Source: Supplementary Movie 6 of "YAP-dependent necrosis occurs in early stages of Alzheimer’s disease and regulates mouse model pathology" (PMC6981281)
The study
The authors use patient tissue, mouse models and human iPSC-derived neurons to study whether, when and how neurons die in Alzheimer's disease, and what part the transcriptional co-activator YAP and intracellular amyloid beta (Aβ) play.

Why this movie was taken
It is one of three movies following single living neurons to compare the positions of YAP and Aβ over time. The neurons come from human iPS cells genome-edited to carry the Alzheimer's APP mutation KM670/671NL, here heterozygous. Neurospheres were electroporated with EGFP-YAPdeltaC (a neuronal YAP isoform) and differentiated for 6 days; no rescue treatment is mentioned. Red: NucRed, nuclei. Green: EGFP-YAPdeltaC. Blue: BTA1, intracellular Aβ. The colours lie over a grey image that looks like transmitted light. Single panel. The methods give one image every 30 min for 36 h; the file has 71 frames, with no clock or scale bar visible in the frames supplied.

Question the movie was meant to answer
Where are YAPdeltaC and Aβ within a mutant neuron, and do their positions, their amounts or the cell's shape change over time?

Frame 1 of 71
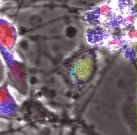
The neuron at the centre carries one copy of the Swedish APP mutation, known to favour BACE1 cleavage and so raise Aβ production, and it also expresses EGFP-YAPdeltaC. YAP normally shuttles: in the nucleus it binds TEAD factors to support transcription, while Hippo-pathway phosphorylation by LATS kinases holds it in the cytoplasm. In earlier work the neuronal YAPdeltaC isoforms were protective, so losing them from the nucleus could cost a neuron its survival signalling. The movie tests whether intracellular Aβ accumulates and whether YAPdeltaC then leaves the nucleus to join it.

At the start, most of this neuron's YAPdeltaC is nuclear, because EGFP and NucRed overlap across a compact, off-centre nucleus. A smaller pool already lies in the cytoplasm beside the nucleus, where it overlaps BTA1. That suggests YAPdeltaC and Aβ share a compartment, though overlap at this resolution cannot show binding. The remaining BTA1 signal is sparse and peripheral. The cell body has a continuous outline with no obvious ballooning, so it looks intact.

Neighbouring cells and the dense cluster beside it have NucRed and stronger BTA1 but little visible EGFP, probably because electroporation reached only some cells. Their Aβ load therefore cannot be compared with their YAPdeltaC position.

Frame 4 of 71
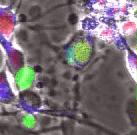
The central neuron keeps most of its YAPdeltaC in the nucleus, while the cytoplasmic pool sharing space with Aβ grows over about 1.5 h. The patchy EGFP and BTA1 overlap beside the nucleus fills out stepwise into a continuous cap. Nuclear EGFP also strengthens relative to NucRed, so this is not simply YAPdeltaC moving out. Continued synthesis of the electroporated protein, with some retained near Aβ, would fit; a focus change could contribute. The soma becomes rounder and more compact, without clear ballooning.

A second, flatter cell nearby probably sheds its YAPdeltaC over the same interval, so the earlier remark about EGFP-poor neighbours needs that exception. Half an hour in, its EGFP partly overlies weak NucRed, with BTA1 along one edge and a small EGFP-filled body beside it. Over the next hour its own EGFP fades almost from view while smooth, intensely EGFP-positive bodies with little NucRed or BTA1 fill on either side, the larger gaining about three-quarters of its area in the last half hour. That order favours cytoplasmic blebs from a failing cell over fragments drifting in, although no connection is resolved.

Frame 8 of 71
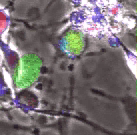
The central neuron keeps its YAPdeltaC nuclear over these 2 h: EGFP stays strong over NucRed, with no net exit toward Aβ. The cytoplasmic cap breaks up and re-forms on the same side, now with more BTA1 relative to EGFP, so its earlier growth has not continued. YAPdeltaC still overlaps Aβ there, but the nuclear pool is not visibly drained. The soma remains compact, without ballooning.

The striking change is in the large EGFP-filled body nearby, which swells to roughly twice its area, fastest in the first hour, while its EGFP dims. Water entry diluting a fixed amount of protein would explain both, and favours a ballooning bleb over debris, although flattening or a focus change could contribute. It lacks NucRed, as cytoplasm would; the second cell beside it, now almost without EGFP, is its likeliest parent. The smaller body vanishes abruptly at the start of the interval; rupture, detachment or resorption are all possible, and none is captured.

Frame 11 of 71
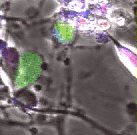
The central neuron still holds its YAPdeltaC in the nucleus, where EGFP stays bright over NucRed, so another 1.5 h passes without a net shift toward Aβ. The BTA1-positive cap persists on the same side but narrows, giving no sign of steady Aβ build-up. The soma shifts progressively against the neighbouring cluster, which itself moves, while the long process below barely does. Tension through shared processes probably draws them together. The soma becomes slightly more compact, without ballooning.

The large EGFP-filled body stops swelling, and its rounded outline sags and pinches at the lower end while EGFP keeps fading. Dilution, my earlier explanation, cannot account for this later loss. Leakage through a failing membrane would fit both changes; the central neuron's steady EGFP argues against general bleaching, though focus or degradation could contribute. No rupture is visible.

On the open substrate, a slender process quickly retracts toward a rounded body at the field's edge, showing that motility continues nearby.

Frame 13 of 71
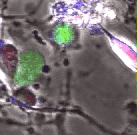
The central neuron keeps its YAPdeltaC in a compact central pool, but NucRed overlap fades, mostly in the last half hour when its area collapses, so calling that pool nuclear is now less secure. A flat neighbour shows clearer NucRed over the same interval while the spindle-shaped cell shows less, so dye or focus seems to vary between cells; nuclear rotation or further EGFP accumulation could also contribute. The one-sided cap where YAPdeltaC meets Aβ becomes a mottled rim around more of the soma, suggesting cytoplasm rearranging around the nucleus rather than YAPdeltaC emptying out of it.

A short rod flecked with BTA1 appears by the open substrate, and half an hour later a similar rod lies beside this soma. It is probably the same loose piece of neurite or debris moving between them, not a process retracting from the neuron. The thin process crossing toward the cluster meanwhile becomes interrupted or leaves focus. The spindle-shaped cell and the cluster shift together while the neuron does not follow, weakening my idea that shared tension draws the neuron in.

The swollen EGFP-filled body keeps fading without shrinking and broadens slightly, so renewed dilution remains possible alongside leakage.

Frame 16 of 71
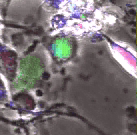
The central neuron keeps YAPdeltaC in its compact central pool, and the pool where it meets Aβ gathers again into a one-sided cap within half an hour. The mottled rim I noted was therefore transient, and over 1.5 h there is still no net YAPdeltaC transfer toward Aβ. NucRed overlap falls almost to nothing while EGFP stays strong. A flat neighbour's NucRed also dips and partly recovers, so dye or focus could explain the loss, and it does not by itself show YAPdeltaC leaving the nucleus.

The soma and adjoining cluster advance together across the substrate, beyond the drift of the whole field, which again suggests adhesion or shared tension. In the last half hour, the straight process below breaks up or leaves focus and the transverse process bows. Release of tension could explain both, though no connection to this soma is resolved.

The rod beside it swings through several orientations without lengthening or shortening much, as a loose or tethered fragment would. The swollen EGFP-filled body fades further and contracts slightly, fitting leakage better than renewed dilution.

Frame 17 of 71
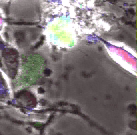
The central neuron abruptly rounds up and moves into the cluster within this half hour, its largest shape change so far. Its flat, dark soma becomes strongly refractile, as expected of a thicker cell lifting off the substrate, while nearby cells look much the same, so a general focus change is unlikely. Loss of substrate adhesion while the cluster pulls would fit. Early death or, if this is still a progenitor, mitotic rounding are alternatives; neither fragmentation nor division is visible.

EGFP-YAPdeltaC spreads into a broader, oblique area, and NucRed overlap returns along it. That restores support for the earlier nuclear reading, although the bright transmitted light pales the colours and makes amounts unreliable. Patches combining EGFP and BTA1 now flank this area on two sides, but the soma has overrun a BTA1-rich neighbour, so some Aβ may not be its own. A net exit of YAPdeltaC from the nucleus remains unshown.

The swollen EGFP-filled body barely changes.

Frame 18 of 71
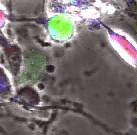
The central neuron completes its rounding within half an hour, becoming a smooth, sharply bounded sphere. It is no larger than the bright, irregular mass it replaces, so it has shed its flat shape without clear ballooning. Loss of adhesion with cortical contraction would probably pull it into a ball. Early death and mitotic rounding both remain possible, as neither blebs, chromosomes nor rupture are visible.

EGFP-YAPdeltaC now fills most of the sphere and remains strong where it overlies NucRed, which covers over half of the labelled soma on the side away from Aβ. The bright EGFP nearly hides that NucRed, but the isolated EGFP-filled bodies have almost none. Much YAPdeltaC therefore probably still lies in the nucleus, although a thick, rounded cell also stacks cytoplasm over it in one view.

The EGFP and BTA1 overlap is now mainly a crescent on one side; the opposite patch is gone, so its Aβ may have belonged to the cluster. Most YAPdeltaC still lies outside this crescent, giving no sign of wholesale transfer to Aβ.

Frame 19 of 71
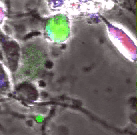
The central neuron loses its perfect sphere within half an hour, becoming slightly oval with an uneven border, and it shifts away from the cluster relative to the substrate. It has not simply been reeled in. Partial re-spreading or uneven cortical contraction could reshape it this way; no division, burst or clear ballooning is visible. The process reaching its side goes from straight to kinked and loses its BTA1 patch at the contact, fitting slackened tension as the soma moves.

EGFP-YAPdeltaC still fills most of the soma, dimmer only on the cluster-facing side, and NucRed persists beneath it at about the same strength. The nuclear pool is therefore probably retained through the rounding. The EGFP and BTA1 crescent narrows on the same side, with no sign of growing Aβ or YAPdeltaC recruitment.

A small, intensely EGFP-positive body without NucRed or BTA1 appears on a distant process, where a faint EGFP spot had shown an hour earlier. Its return to the same place favours a swelling on that process over a drifting fragment, though its parent cell is unknown. The swollen body dims slightly further.

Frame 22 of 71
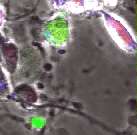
The central neuron rounds up again within the first half hour, then loses its ball shape. By the end the soma is squarer, with a small EGFP-positive extension toward the cluster. Renewed adhesion or uneven contraction would fit. No division follows, making mitotic rounding less likely. EGFP-YAPdeltaC becomes dimmer and mottled, and the fall is clear over the NucRed-labelled nucleus, where NucRed itself does not weaken. A thinner cell would be expected to dim both, so this may be the first decline in nuclear YAPdeltaC, although it is modest and display saturation blurs its onset. The Aβ crescent breaks into a smaller patch on the same side, without accumulating.

The spindle-shaped neighbour advances steadily into the cluster against the opposite field drift. Its nucleus travels with it and the process ahead shortens, probably somal translocation along a leading process.

The small EGFP-filled body roughly doubles in width, fastest at first, with little dimming. Growth in place strengthens the case for an inflating bleb or swelling; inflow or signal saturation could hide dilution. The older swollen body nearly fades away, as expected if protein is leaking or degrading.

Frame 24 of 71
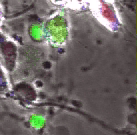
The central neuron now probably pushes out a cytoplasmic bleb, its first possible ballooning. On the Aβ-bearing side, a dark patch with only traces of EGFP becomes a small EGFP-positive body within half an hour, then a larger, brighter, smooth sphere. Meanwhile the soma's EGFP fades and the side toward the cluster darkens, as expected if soluble YAPdeltaC flows out through a weakened cortex. An adjacent cell or fragment entering focus remains possible, since no neck is resolved.

The Aβ patch loosens into speckles between soma and sphere, while the sphere itself has little BTA1. NucRed stays in the soma, under EGFP that is still strong but weakening, and is nearly absent from the sphere. The sphere thus fills with YAPdeltaC but without obvious Aβ or nucleus, as a cytoplasmic bulge would; whether its protein came from the nucleus cannot be told. The resemblance to the earlier isolated EGFP bodies strengthens the bleb reading for them; the lower one barely grows now and becomes slightly mottled.

The spindle-shaped neighbour keeps advancing, leaving thin trailing strands, probably retraction fibres.

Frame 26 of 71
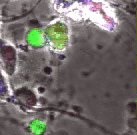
The central neuron's presumed bleb keeps inflating: the sphere gains roughly two-thirds of its area over this hour while its EGFP stays bright. Water entry alone should dilute it, so YAPdeltaC is probably flowing in too, although signal saturation could hide dilution. The soma dims over the same interval and loses its EGFP-positive extension toward the cluster, which favours a transfer from soma to bleb. Still, no open neck is resolved.

Aβ stays behind, with BTA1 speckles narrowing to the junction and little inside the sphere, so the growing YAPdeltaC pool is not one held at Aβ. NucRed remains spread through much of the soma, and briefly shows nearly alone in the darker end, while EGFP over it weakens. The nucleus therefore stays in the soma and still holds YAPdeltaC, but less of it; whether the difference went into the sphere is not shown.

The older swollen body loses its last detectable EGFP without a visible burst, as expected from slow leakage or degradation. The spindle-shaped neighbour pushes further into the cluster, and its NucRed-labelled nucleus becomes narrow and bent, probably squeezed as the soma advances.

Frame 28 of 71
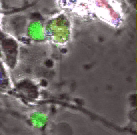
The central neuron's presumed bleb stops inflating. The EGFP-filled sphere shows no net growth over this hour, flattening slightly where it faces the soma, with no clear dimming. The forces driving growth have probably balanced: cortex reassembling around a bleb can halt it in other cells, and a closing neck would do the same. Neither is visible here, and it does not yet burst.

In the soma, EGFP falls further at the end toward the cluster, exposing NucRed flecks. Elsewhere it stays mixed with NucRed and hardly changes. Some YAPdeltaC therefore probably remains nuclear, while the sphere holds EGFP without NucRed, as cytoplasm would. BTA1 stays as speckles at the junction, without spreading into the sphere.

NucRed fades in two flat neighbours but not in the spindle-shaped cell, so dye or focus still varies between cells. That cell extends toward open substrate in the first half hour, then pauses, reversing its earlier advance.

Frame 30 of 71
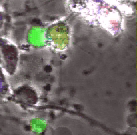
The central neuron's presumed bleb starts inflating again: the EGFP-filled sphere gains roughly a quarter of its area, mostly in the first half hour, so the stop I described was only a pause. Its EGFP stays bright, as expected if YAPdeltaC enters with the water, though saturation could hide dilution. A faint EGFP strip now reaches from the sphere's upper side toward the soma, the first hint of a neck, but overlapping edges could look the same.

In the soma, EGFP and NucRed overlap more evenly. EGFP over the nucleus weakens while NucRed holds its level, so the mixture shifts toward NucRed. Some YAPdeltaC probably remains nuclear, but this pool is shrinking while the sphere fills. BTA1 forms a narrow strip at the junction, partly overlapping EGFP, and still does not enter the sphere in quantity.

The lower EGFP-filled body contracts slightly, so it no longer parallels the bleb. In the spindle-shaped neighbour, the long NucRed band shortens to a patch near the tip; its nucleus may be relaxing, or part is obscured in this bright cell.

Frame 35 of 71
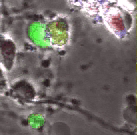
The central neuron's presumed bleb grows little for about 2 h, then reshapes quickly: in the last half hour the EGFP-filled sphere becomes a bean, sending a lobe along the soma's lower side. Spreading against the soma, or cytoplasm pushing through a locally weakened cortex, would do this. The lobe nearly touches the soma, but overlap could still mimic a neck, and the strip I suggested as one comes and goes.

The soma keeps its mixed EGFP and NucRed, with a small NucRed-only spot newly exposed in its darker end, so some YAPdeltaC probably remains nuclear. BTA1 stays confined to the junction and finally overlaps EGFP less; neither Aβ build-up nor YAPdeltaC recruitment follows.

The bright strand from soma to cluster loses its visible link after the first half hour, while the soma holds its place on the substrate, so cluster tension is not moving it now. The spindle-shaped neighbour resumes extending onto open substrate, its NucRed patch enlarging into a clearer nucleus, which supports obscuring rather than nuclear shrinkage earlier.

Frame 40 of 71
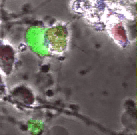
The central neuron keeps feeding its presumed bleb. Over these 2.5 h the EGFP-filled bean holds at first, then enlarges by perhaps a quarter, mostly after the first hour, wrapping further along the soma without dimming. Water and YAPdeltaC entering together would fit, though saturation could mask dilution. EGFP now meets the soma along the upper side with little gap, which favours a connection but could still be overlap.

In the soma, EGFP and NucRed stay mixed, and EGFP with weak NucRed spreads over the darker end, so the NucRed-only spot disappears. Some YAPdeltaC probably remains nuclear. BTA1 stays at the junction, where its EGFP overlap comes and goes; the loss I reported was fluctuation. Neither Aβ nor its overlap with YAPdeltaC builds up.

A fine strand again reaches toward the cluster, so the lost link was probably not a complete detachment. The lower EGFP body becomes dimmer and patchier without swelling, fitting leakage or degradation. NucRed recovers in two neighbours, suggesting dye or focus variation rather than nuclear loss.

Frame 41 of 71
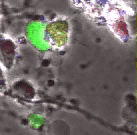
The central neuron pauses in feeding its presumed bleb. The EGFP-filled bean keeps its size, curve and brightness over this half hour as it and the soma move with the drifting field. Along the upper side, where EGFP had met the soma with little gap, the contact becomes paler and patchier, so it does not yet establish an open neck. A narrowing neck, or simply a shifted overlap of two edges, would look like this.

In the soma, EGFP and NucRed now mix more evenly, including across most of the darker end, so YAPdeltaC probably still occupies the nucleus rather than having emptied into the bleb. The mixed region tapers slightly at its lower, junction-facing corner, perhaps as the nucleus turns. BTA1 stays in speckles at the junction with less EGFP overlap, within its usual fluctuation.

The lower EGFP body looks rounder and less mottled, so the patchiness I read as leakage or degradation was at least partly transient.

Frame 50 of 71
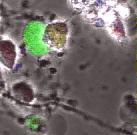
The central neuron's presumed bleb resumes inflating. The EGFP-filled bean gains more than a third in area over these 4.5 h, mostly after the first 2 h, bulging outward and downward. This time its EGFP becomes slightly dimmer and grainier, so water entry may now outpace YAPdeltaC supply. The dimming also suggests the signal is less saturated than before, although thinning or a focus change could contribute.

In the soma, EGFP falls while NucRed keeps about the same level, so the nuclear YAPdeltaC pool is weakening over a persisting nucleus. The darker end toward the cluster loses most of its EGFP and shows NucRed flecks that come and go. The remaining overlap means some YAPdeltaC probably stays nuclear; outflow, degradation or bleaching could all reduce it. BTA1 stays in speckles at the junction without building up, and the fine strand to the cluster persists, so the soma has not visibly detached or ruptured.

The lower EGFP body shrinks and becomes ragged and dimmer, restoring support for leakage or degradation. BTA1 grows beside a flat neighbour whose NucRed strengthens, though whether that Aβ lies inside it is unclear.

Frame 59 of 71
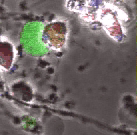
The central neuron's presumed bleb nearly stops inflating over these 4.5 h. The EGFP-filled bean widens only slightly, mainly in the first 1.5 h, yet its EGFP keeps dimming, so dilution by water no longer explains the loss well. Leakage, degradation or bleaching probably contributes. The body has not visibly burst or retracted.

In the soma, the mixed EGFP and NucRed signal shifts toward NucRed, and the end toward the cluster becomes mostly NucRed. NucRed holds a steady level in this soma while EGFP over it falls by roughly two-fifths, so the shift reflects a weakening YAPdeltaC signal over a persisting nucleus, not a brightening dye. BTA1 stays at the junction, its EGFP overlap flickering without lasting gain, so Aβ is not visibly drawing in YAPdeltaC.

The fine strand to the cluster fades from view about midway without the soma recoiling, suggesting it carried little tension. The spindle-shaped cell loses detectable NucRed, then shows it more extensively, with BTA1 newly at its tip; this speed favours focus or optical masking over nuclear change. The lower EGFP body fades further.

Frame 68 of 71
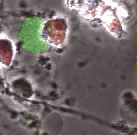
The central neuron is losing YAPdeltaC from both compartments. EGFP in the presumed bleb fades over these 4.5 h, far more than its slight gain in area could explain. In the soma, EGFP falls to scattered traces, nearly vanishes about 3 h in and flickers partly back at the end, while NucRed stays at a steady level. The nuclear pool therefore probably weakens while the nucleus persists, and the bleb does not brighten as it would if it were collecting that protein. The lower EGFP body also fades to specks, so a shared cause such as bleaching or falling synthesis now deserves more weight beside leakage and degradation.

The bleb stretches slightly at its upper end, and its outer lower flank becomes indented where it meets a dark particle. An obstacle or softening cortex would fit, but it neither bursts nor retracts, and the soma keeps its outline.

BTA1 remains as junctional speckles without building up, so YAPdeltaC is not leaving the nucleus for a visible Aβ store.

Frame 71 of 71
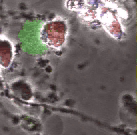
The central neuron ends the movie with little YAPdeltaC left over its nucleus. The last traces of EGFP in the soma thin out step by step to a few specks, mostly along the bleb-facing side, while NucRed persists at a steady level. Compared with the start, when EGFP overlapped NucRed strongly, this supports a late decline in nuclear YAPdeltaC, although bleaching may exaggerate it.

The presumed bleb stops growing, shrinks slightly, and its border roughens, but it does not burst. It still holds most of the visible EGFP, so the neuron probably sheds YAPdeltaC into swollen cytoplasm, though a connecting neck was never resolved. In related work on Alzheimer's neurons, intracellular Aβ is reported to trap YAP in the ER, and the necrosis that follows shows extreme ER expansion [PMC8251586]; no ER marker tests that here.

BTA1 stays as junctional speckles, with only passing EGFP overlap. YAPdeltaC therefore leaves or is lost without visibly collecting at a growing Aβ store. Ballooning suggests a failing neuron, but the soma keeps its outline, so its death is not shown.

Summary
YAP supports transcription in the nucleus and is held in the cytoplasm by Hippo-pathway phosphorylation; nuclear YAPdeltaC was protective in earlier work. In this Swedish-APP neuron, EGFP-YAPdeltaC began mostly over NucRed, with a small cytoplasmic pool overlapping Aβ. That overlap formed a cap by about 1.5 h, then fluctuated. NucRed nearly vanished from view at about 6.5 to 7.5 h, then returned under strong EGFP as the cell rounded up at 8 h.

EGFP over the nucleus began to fall at about 10 h. At about 11 h a small EGFP-filled sphere appeared on the Aβ-bearing side and grew. It is probably a cytoplasmic bleb, although no neck was resolved. It inflated in bursts, wrapped the soma by 19.5 h and grew until roughly 26 h, then mainly dimmed. In the soma NucRed then held steady while EGFP declined, to scattered traces by about 31.5 h and specks at 35 h. Aβ stayed in speckles at the junction. The soma neither ruptured nor fragmented, so death was not shown.

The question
Partly answered. YAPdeltaC lies mainly over the nucleus in frame 1, with a minority overlapping Aβ; frame 18 shows it filling the rounded soma, with NucRed still beneath. Frame 24 shows the presumed bleb, frame 40 its enlargement while the soma still mixes EGFP and NucRed, and frame 71 EGFP mostly beside a NucRed-filled soma. Position, amount and shape therefore change, but Aβ does not visibly build up, and its YAPdeltaC overlap declines. Nuclear YAPdeltaC starts to fall slightly before the bleb is seen, and most is lost while the bleb exists. Transfer from nucleus to bleb is unproven: on the display, the bleb gains more EGFP than the soma loses, so synthesis or cytoplasmic supply probably contributes. Binding to Aβ and cause remain untested: this is one neuron, with possible bleaching and display saturation. The two companion YAPdeltaC movies also show an EGFP-filled, NucRed-free bulge beside a soma that ends with little EGFP over NucRed.

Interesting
Aβ stays out of the presumed bleb (frames 24 to 71). Soluble YAPdeltaC may flow in while Aβ is held in organelles or aggregates. Related work reports that Aβ traps YAP in the ER [PMC8251586]. In two companion movies of homozygous neurons, labelled as ER ballooning, similar bulges carry ER-tracker near background, and one also lacks BTA1. That fits cytoplasm without organelles, though a diluted, swollen ER is not excluded. The segregation is clear, the mechanism a guess; co-imaging ER, lysosome and membrane markers with EGFP photobleaching recovery would test both it and the neck.

The presumed bleb persists for about 24 h without bursting, and its growth pauses and resumes. In a companion homozygous neuron, a similar bulge lost its EGFP within one frame interval while its outline remained, as sudden leakage would look. The neuron here may have a long, perhaps reversible stage of failing volume control before such leakage. Persistence is well supported, reversibility is not; longer imaging with a membrane-integrity dye, osmotic challenge and YAP rescue would test it.

Separate EGFP-filled bodies also swell and fade: one more than triples in area between 1 and 3.5 h and is gone by 12.5 h, and another fades late to specks. The first two seen appear just as a neighbouring cell loses its EGFP, so bleb shedding may not be unique to the central neuron. Ballooning might be shared by overexpressing cells, or caused by electroporation or excess YAPdeltaC. Confidence is low because no connection is resolved; EGFP-only and unedited controls, with membrane labelling, would separate these.

